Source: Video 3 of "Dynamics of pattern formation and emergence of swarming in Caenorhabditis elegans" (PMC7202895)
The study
The authors put thousands of C. elegans worms on agar plates with bacterial food, film how they distribute and move, and test how oxygen, worm density and the bacteria affect this.

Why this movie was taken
To read oxygen locally among crowded worms feeding on a bacterial lawn. A fibre-optic oxygen sensor is placed on the lawn while ambient oxygen is controlled. It is a single greyscale view with no fluorescent marker. The green label (O2set) is the ambient oxygen setting; the black label (O2m) is the sensor reading, both in percent. The caption gives the ambient setting as 21%, but the label in the first and last frames reads 20%. The printed clock runs from 00:00:01 to 01:14:07, taken as h:min:s, the format stated for other movies of the paper. The strain is not stated for this movie (the paper uses mainly the laboratory strain N2 and npr-1 mutants). No scale bar is visible in the first or last frame.

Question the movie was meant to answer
What oxygen level does the sensor read among the worms, compared with the ambient setting, and does it change with what the worms are doing around it?

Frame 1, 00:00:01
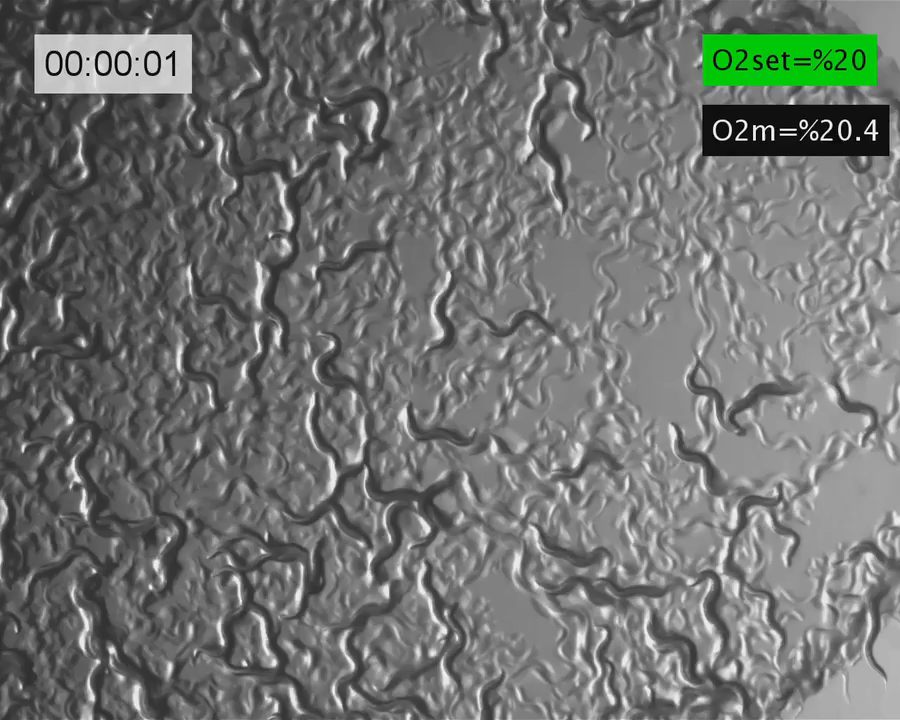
The system is a crowd of C. elegans grazing on a thin bacterial lawn, where oxygen, food and neighbours are coupled. Worms have no lungs or blood vessels; oxygen diffuses in through the body surface, and both worms and respiring bacteria draw it down. If consumption outpaces diffusion from the air, a local low-oxygen pocket forms. In other work, the neurons URX, AQR and PQR sense high oxygen through soluble guanylate cyclases, and npr-1 mutants avoid 21% oxygen and aggregate on food, whereas N2's NPR-1 variant suppresses this avoidance (PMC5334569). The strain here is not stated. The probe asks whether crowding and feeding measurably change oxygen where the worms are.

At the start, the worms are dispersed rather than packed: single sinusoidal bodies lie among short chains and branched groups that touch along their flanks or end to end, with no large aggregate. The fine wavy relief between them is probably mostly grooves and ridges left in the bacteria by crawling worms, implying that this lawn has already been heavily travelled; some may be smaller worms. The sensor reads 20.4% against a 20% setting, but its fibre has not yet entered the view, so this is probably chamber air and says nothing about oxygen among these worms.

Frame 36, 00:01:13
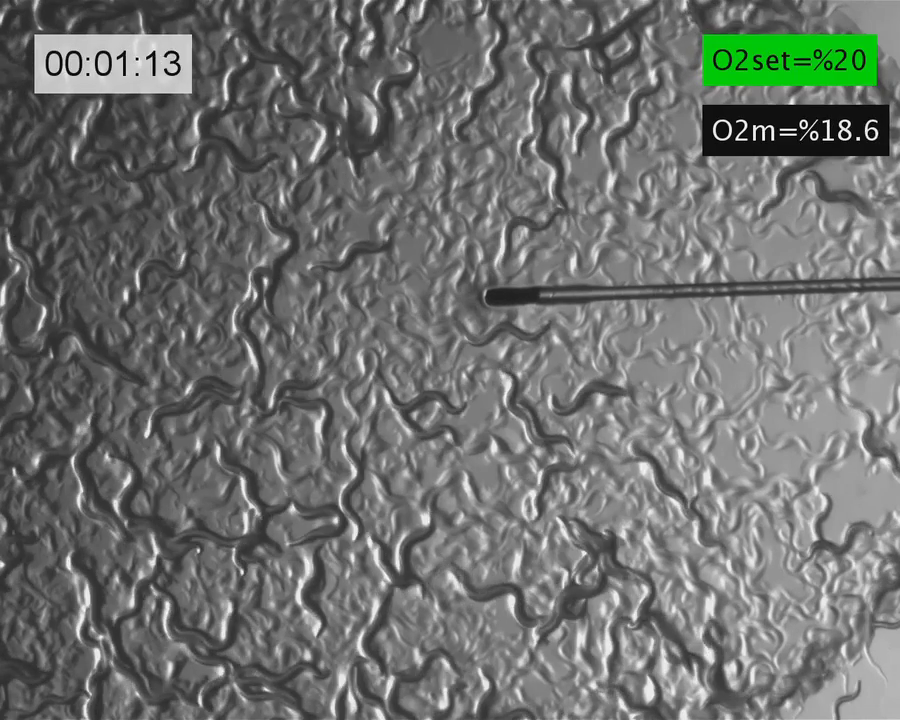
The worms are still roaming the lawn individually at near-atmospheric oxygen. Sinusoidal bodies change place within seconds, and contacts form and loosen; a small knot of worms well below the probe persists loosely, but no large aggregate builds. Smooth lawn patches in the middle have largely become grooved as worms crossed them, which supports reading the fine relief as mostly crawling tracks.

The sensor reading falls from 20.4% to 18.6%, but this is not yet evidence of worm respiration. Most of the drop, to about 19%, came before the fibre was in view, and the reading was still 19.0% after it appeared among the scattered worms. It probably reflects chamber gas or the sensor settling, though consumption near an out-of-view tip is possible. The later 0.4-point decline is barely beyond the reading's fluctuation, so any depletion by sparse worms and bacteria is small.

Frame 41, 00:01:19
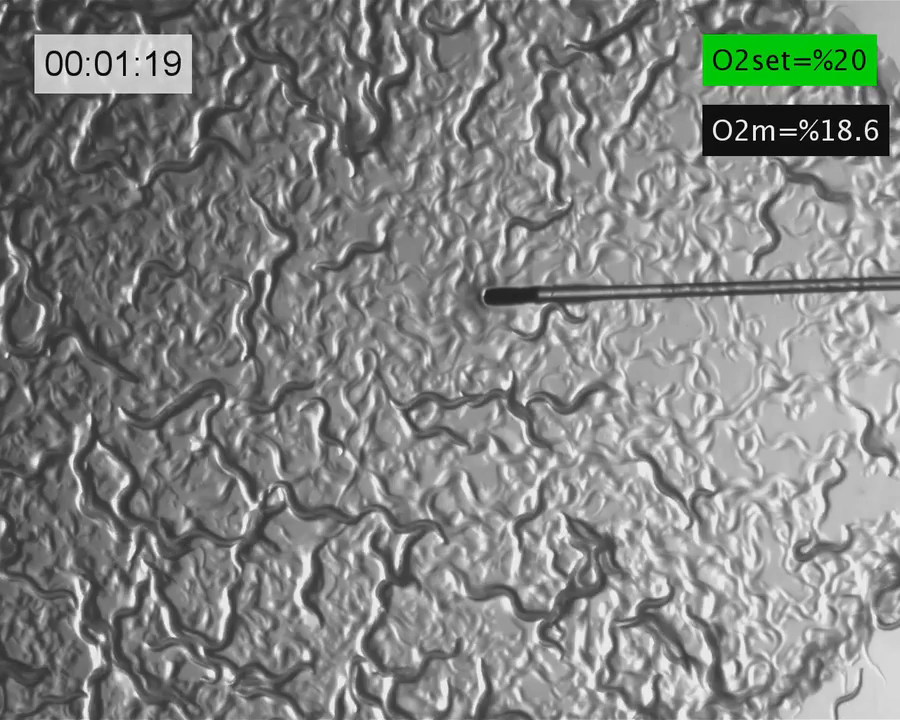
The worms keep crawling and regrouping, but six seconds of movement has no detectable effect on the probe: oxygen stays at 18.6%. Some worms shift by a substantial part of a body length, including one that passes from just below the probe tip to beneath the fibre. Others, such as the looped group at the far side of the lawn, hardly move. This mix probably reflects individual differences between roaming and slower feeding, although pharyngeal pumping cannot be resolved.

Contacts remain short-lived. The knot below the probe opens and its lower branch separates, while worms elsewhere link into a chain. Near the lawn edge, one worm bends one end into a tight hook, possibly the start of a reorientation.

The fine relief keeps its pattern while the worms move through it, strengthening the case that it is mostly crawling tracks. With only scattered worms near the tip, the steady reading, 1.4 points below the setting, cannot separate respiration by worms or bacteria from a sensor offset.

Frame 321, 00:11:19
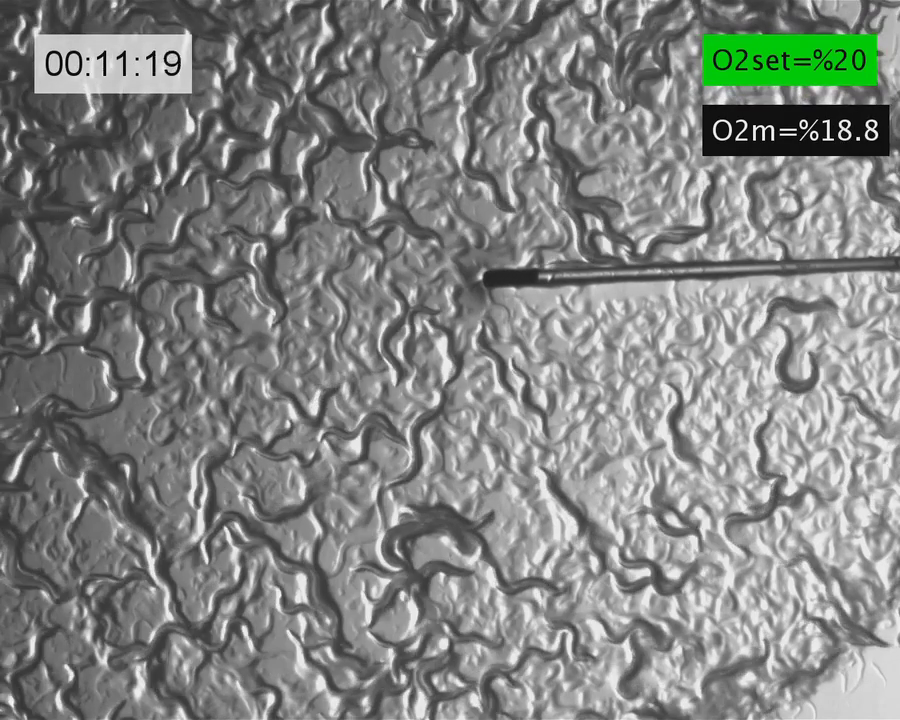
The worms are shifting from loose, short-lived contacts toward a more connected but still patchy network, most clearly on the side of the lawn away from the probe. There, bodies now join into cords and star-shaped junctions around emptier patches. Below and to the side of the tip, a bundle of flank-aligned worms holds much the same place for at least three minutes, though it is loosening into an arc and its members may be exchanging. Other knots disperse, so this is at most early clustering. Touch, pheromones or local oxygen could promote it; the frames do not say which.

Smooth patches are opening amid the fine relief on the more networked side, where worms have probably eaten the bacteria or swept them aside. Where the relief survives it holds its pattern from moment to moment, as grooved bacteria would and crawling small worms would not. In another movie of this study, with fluorescent bacteria and N2 worms, a similar fine mesh is made of bacteria.

The sensor stays within 18.4–19.0%. Only scattered worms pass its tip, so this steady value does not report oxygen inside the groups.

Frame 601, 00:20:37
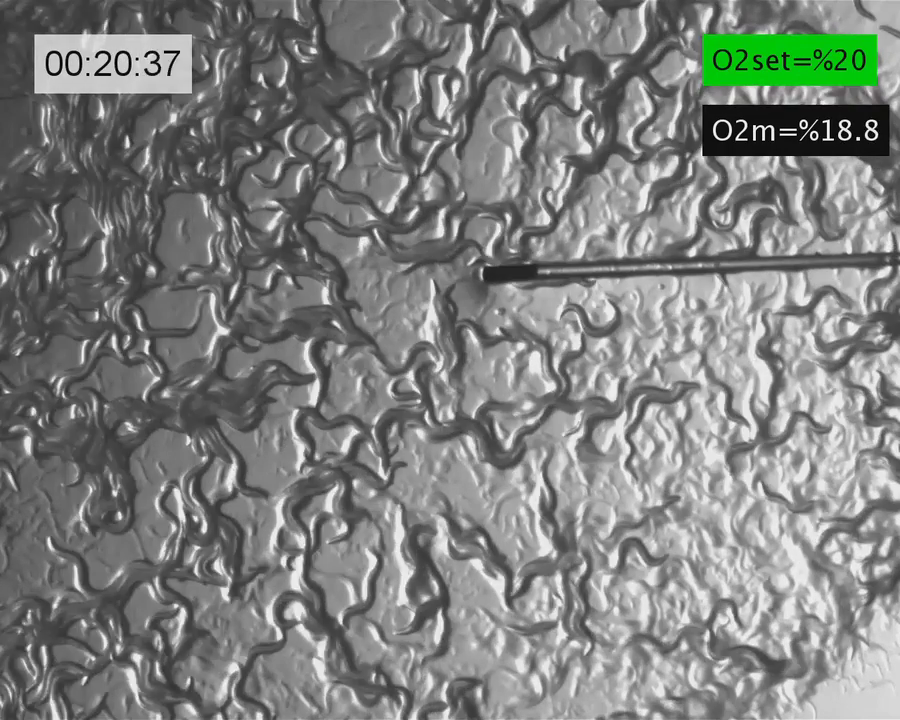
The worms are gathering into a dense, branched network that expands from the far side of the lawn toward the probe. On the far side, strands thicken into many-worm bundles around nearly empty gaps. By the end, the network reaches the tip and extends below it, while worms nearer the lawn edge remain more scattered but have also become more numerous. Worms probably move in from beyond the view, since rearrangement alone would not readily explain more bodies across most of the field.

Loss of the fine relief spreads the same way, leaving smooth ground between bundles. The bacteria there have probably been partly eaten and partly drawn into the strands: in another movie of this study, with fluorescent bacteria and N2 worms, the gaps darken while bacteria concentrate among the bundled worms. Bare gaps therefore need not mean that the bundles lack food. Local depletion may push worms onward while contact, gathered food and local oxygen hold them together, but cause and effect cannot be separated here.

The sensor still reads 18.4–19.0%. Strands pass close by, yet the tip lies in a gap, so bundle interiors remain unsampled. Thinning bacteria there brings no detectable oxygen rise, perhaps because their draw was small, arriving worms offset it, or calibration sets the gap.

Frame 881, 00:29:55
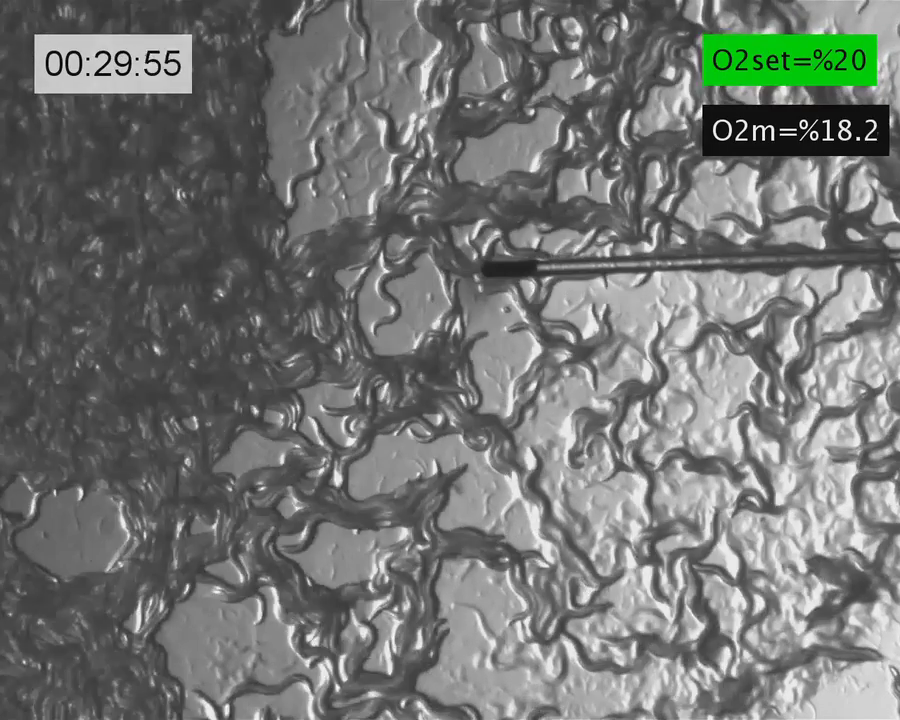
The worms' network is condensing into a nearly continuous crowd that advances from the far side of the lawn toward the probe. The bundles there merge into a packed sheet, first toward the top of the view and then lower down, where the worms close around the remaining gaps and shrink them. Its upper margin is sharp against almost bare ground, while elsewhere cords of worms bridge it to the branched network ahead. The increase in bodies again implies immigration from beyond the view. Ahead of the sheet, the furrowed bacterial layer keeps thinning, so depletion may be drawing worms toward remaining food while contact, bacteria gathered among them and slowing in lower oxygen keep them packed. The frames cannot test these causes.

The sensor fluctuates between 18.4% and 18.8% until about 00:28:45, then reads 18.2–18.4% from 00:28:55 as bundles crowd its tip. This is the first decline that plausibly reflects respiration there, though it is small and drift remains possible. The tip still lies ahead of the packed sheet, whose interior oxygen is unsampled.

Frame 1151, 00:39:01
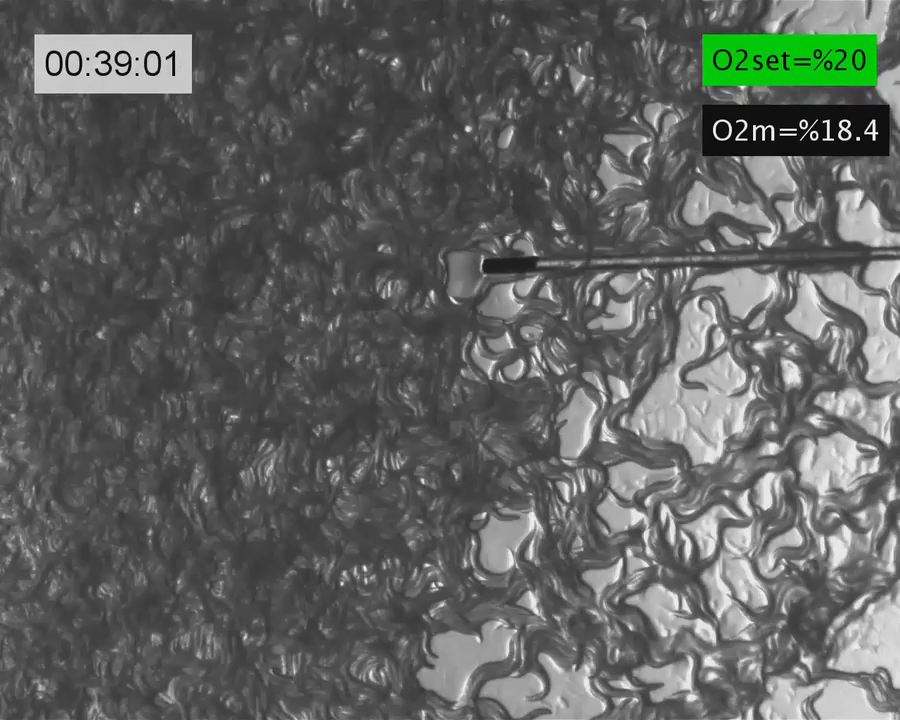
The worm crowd now advances as a dense front, spreading from the far side to cover more than half the view and reach the probe. Beside the fibre it moves two to three body lengths in nine minutes, far slower than single worms usually crawl, so recruitment, local slowing or feeding probably sets its pace. Ahead of it, worms join into thicker bundles as the furrowed bacterial layer becomes smooth up to near the lawn edge. The sheet therefore settles largely on ground that the looser network has already cleared, and even closes over the bare patch above the probe. Food left on the ground does not explain the packing; bacteria gathered among the bodies, contact or low oxygen could hold worms there.

The sensor swings between 16.8% and 18.8%, wider than before. Its lowest value, at 00:35:43, comes as worms close around the tip, and its highest, at 00:38:43, as a small worm-free pocket opens there; it ends at 18.4%. Elsewhere in the interval the readings do not track packing closely. Bodies touching the tip may deplete oxygen briefly, but the decline noted earlier has not become sustained, and oxygen within the sheet remains unresolved.

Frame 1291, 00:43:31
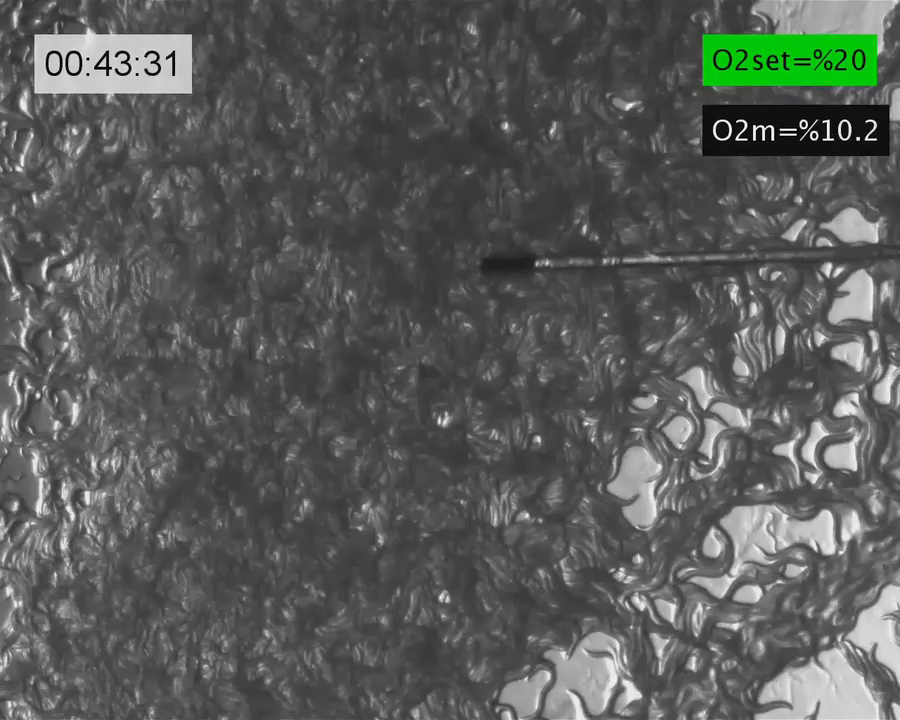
The crowd has engulfed the probe, and oxygen collapses where the worms are. Once they close the pocket at the tip, the reading dips to 16.4% and recovers to 17.6%. Then, as bodies blur the outline of the tip, it plunges from 17.6% at 00:40:43 to 5.2% at 00:41:07. After a partial rebound to 7.2% at 00:41:55 it reaches 0.2% by 00:42:19, while the setting stays at 20%. A fall this large cannot be drift. Respiration in the pile must outpace diffusion through it, but its sources cannot be separated: the ground was cleared beforehand, yet in another movie of this study N2 worms gather fluorescent bacteria into the leading part of the swarm. The earlier steady readings missed the crowd's interior because the tip sat in gaps or at its edge.

After about a minute near zero, oxygen climbs from 1.4% to 10.2% in the last 12 seconds although worms still cover the tip. Shifting bodies may have opened an air path or thinned the layer above it, so packing seen from above does not alone set local oxygen.

The front keeps advancing toward the lawn edge, while on the far side the crowd loosens into strands around smooth gaps. This emerging rear suggests a travelling swarm leaving depleted ground rather than an ever-widening sheet. Low oxygen could slow worms and hold them together, but that link remains untested.

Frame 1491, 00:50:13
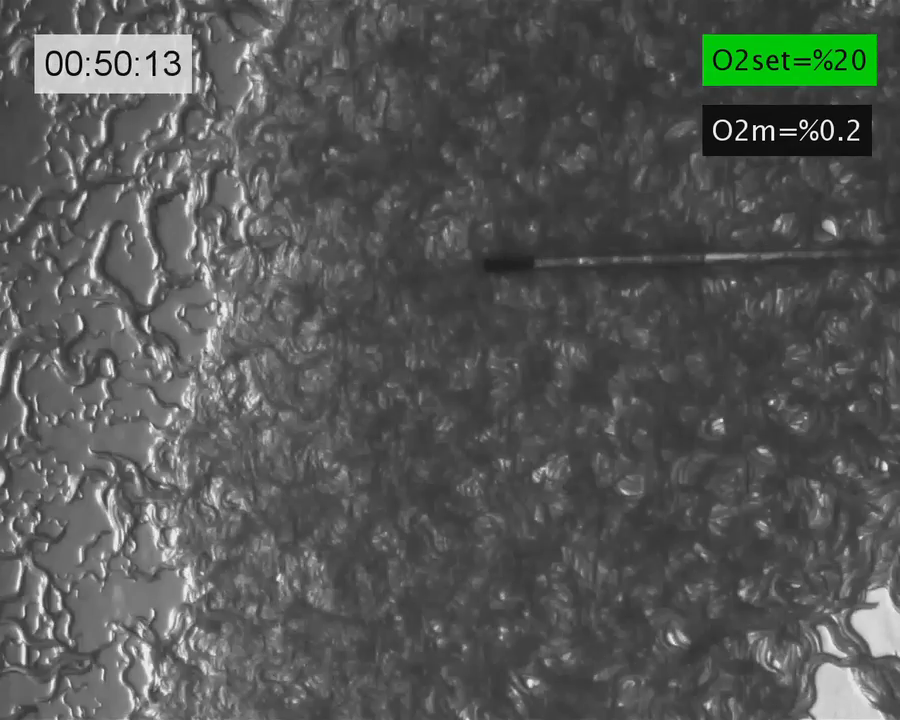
The crowd now moves as a travelling swarm, and its interior sits near anoxia. Ahead of the probe, worms fill the remaining gaps between bundles within about five minutes, leaving only a small bare corner near the lawn edge. The rear meanwhile withdraws toward the probe by roughly a few body lengths, leaving stragglers and short strands on smooth, apparently grazed ground. This strengthens the idea of a swarm quitting depleted food, although its front has largely left the view, so its full width is unknown.

At the tip, the rebound vanishes within 12 seconds, to 0.8% at 00:43:43. Smaller bursts follow, up to 4.6% at 00:45:49 and 1.8% at 00:47:19, and from 00:47:25 the reading stays at 0.0–0.6%. The bursts under continuous cover suggest moving bodies intermittently let air in, until denser packing seals the tip. In other work, worms crowded in small wells used oxygen faster than shaking could restore it (PMC12258713), so a thick pile of respiring bodies could plausibly draw it down this far. Surface worms probably meet far more oxygen, and the continued rearrangement may cycle individuals between layers; individual paths cannot be followed here.

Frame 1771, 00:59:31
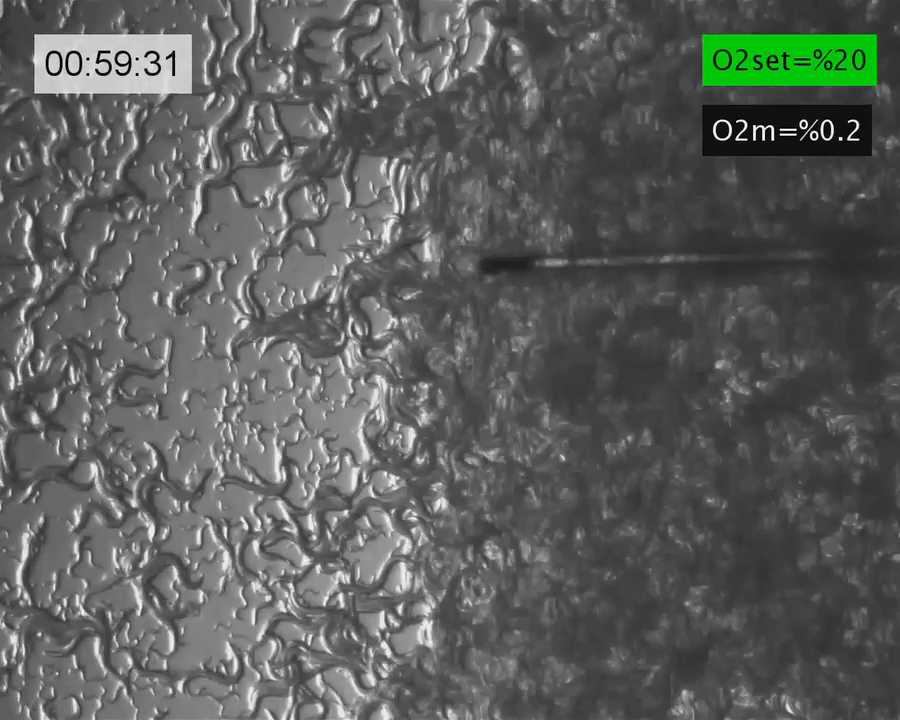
The swarm's rear keeps retreating across the grazed ground and now lies just behind the probe tip, yet oxygen there stays essentially exhausted. The dense pile pulls back by perhaps two adult body lengths in nine minutes, faster at first than later, while worms close the last bare corner near the lawn edge. The pile also looks darker and obscures more of the fibre, so worms are probably stacking thicker.

The tip shows one last small burst, 1.6% at 00:50:55, then reads 0.0–0.2% from 00:51:19 to the end, a difference too small to call recovery. With the bursts gone, respiration probably takes up oxygen as fast as it diffuses in. With open ground less than about a body length from the tip, the gradient at the rear must be steep if that ground is near ambient, though it is unsampled.

Behind the swarm, a shifting network of larger worms dissolves into stragglers among many short, curved bodies, probably larvae. They rearrange completely within seconds, unlike the early fine relief, which kept its pattern, so small worms are unlikely to have made that relief.

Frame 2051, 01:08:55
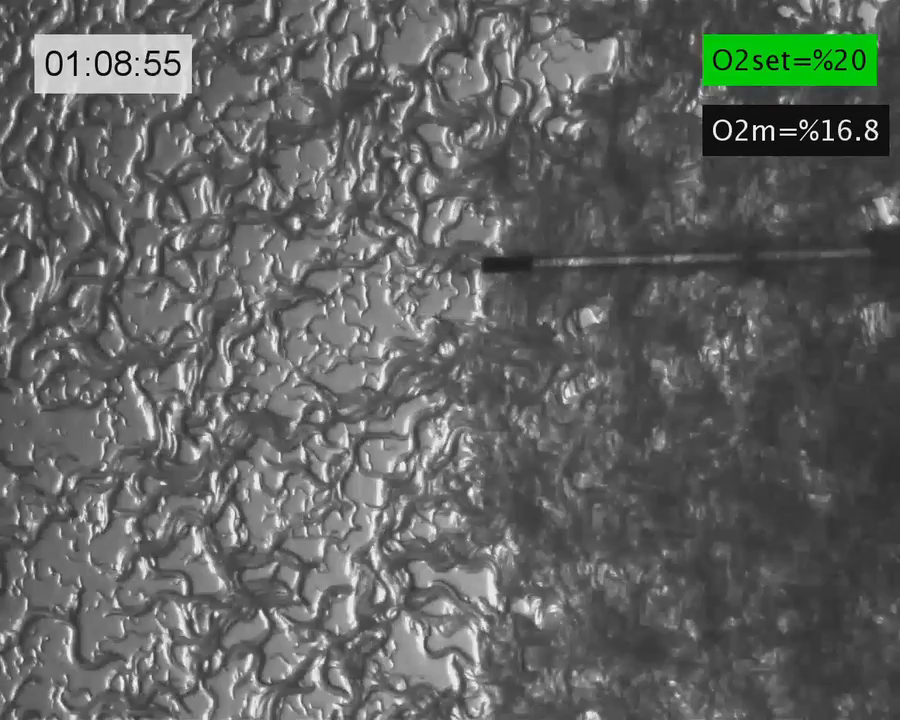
The swarm's rear has reached the probe, and oxygen returns as the pile uncovers the tip. Over nine minutes the packed edge withdraws by roughly a body length or less beside the fibre, and further above it. The return is not gradual: oxygen flickers above a near-zero base, with bursts to 6.8% at 01:01:25, 5.6% at 01:05:31 and 4.2% at 01:06:55, each collapsing again within about half a minute to a minute as bodies shift around the tip. From 1.2% at 01:08:19 it then jumps to 13.8% within 12 seconds and reaches 16.8%, as smooth ground opens right against the tip. With the setting still 20%, this recovery rules out a failed sensor and strengthens the case that the pile, not the lawn alone, caused the anoxia. It also supports a steep gradient at the rear, although small openings within the pile around the fibre suggest that loosening bodies admit air too.

The worms behind do not simply thin out, as the last note implied: cords and branches become denser by the end and still connect to the pile. Near-ambient oxygen may make such worms more active, but their speeds and any return to the swarm are unresolved.

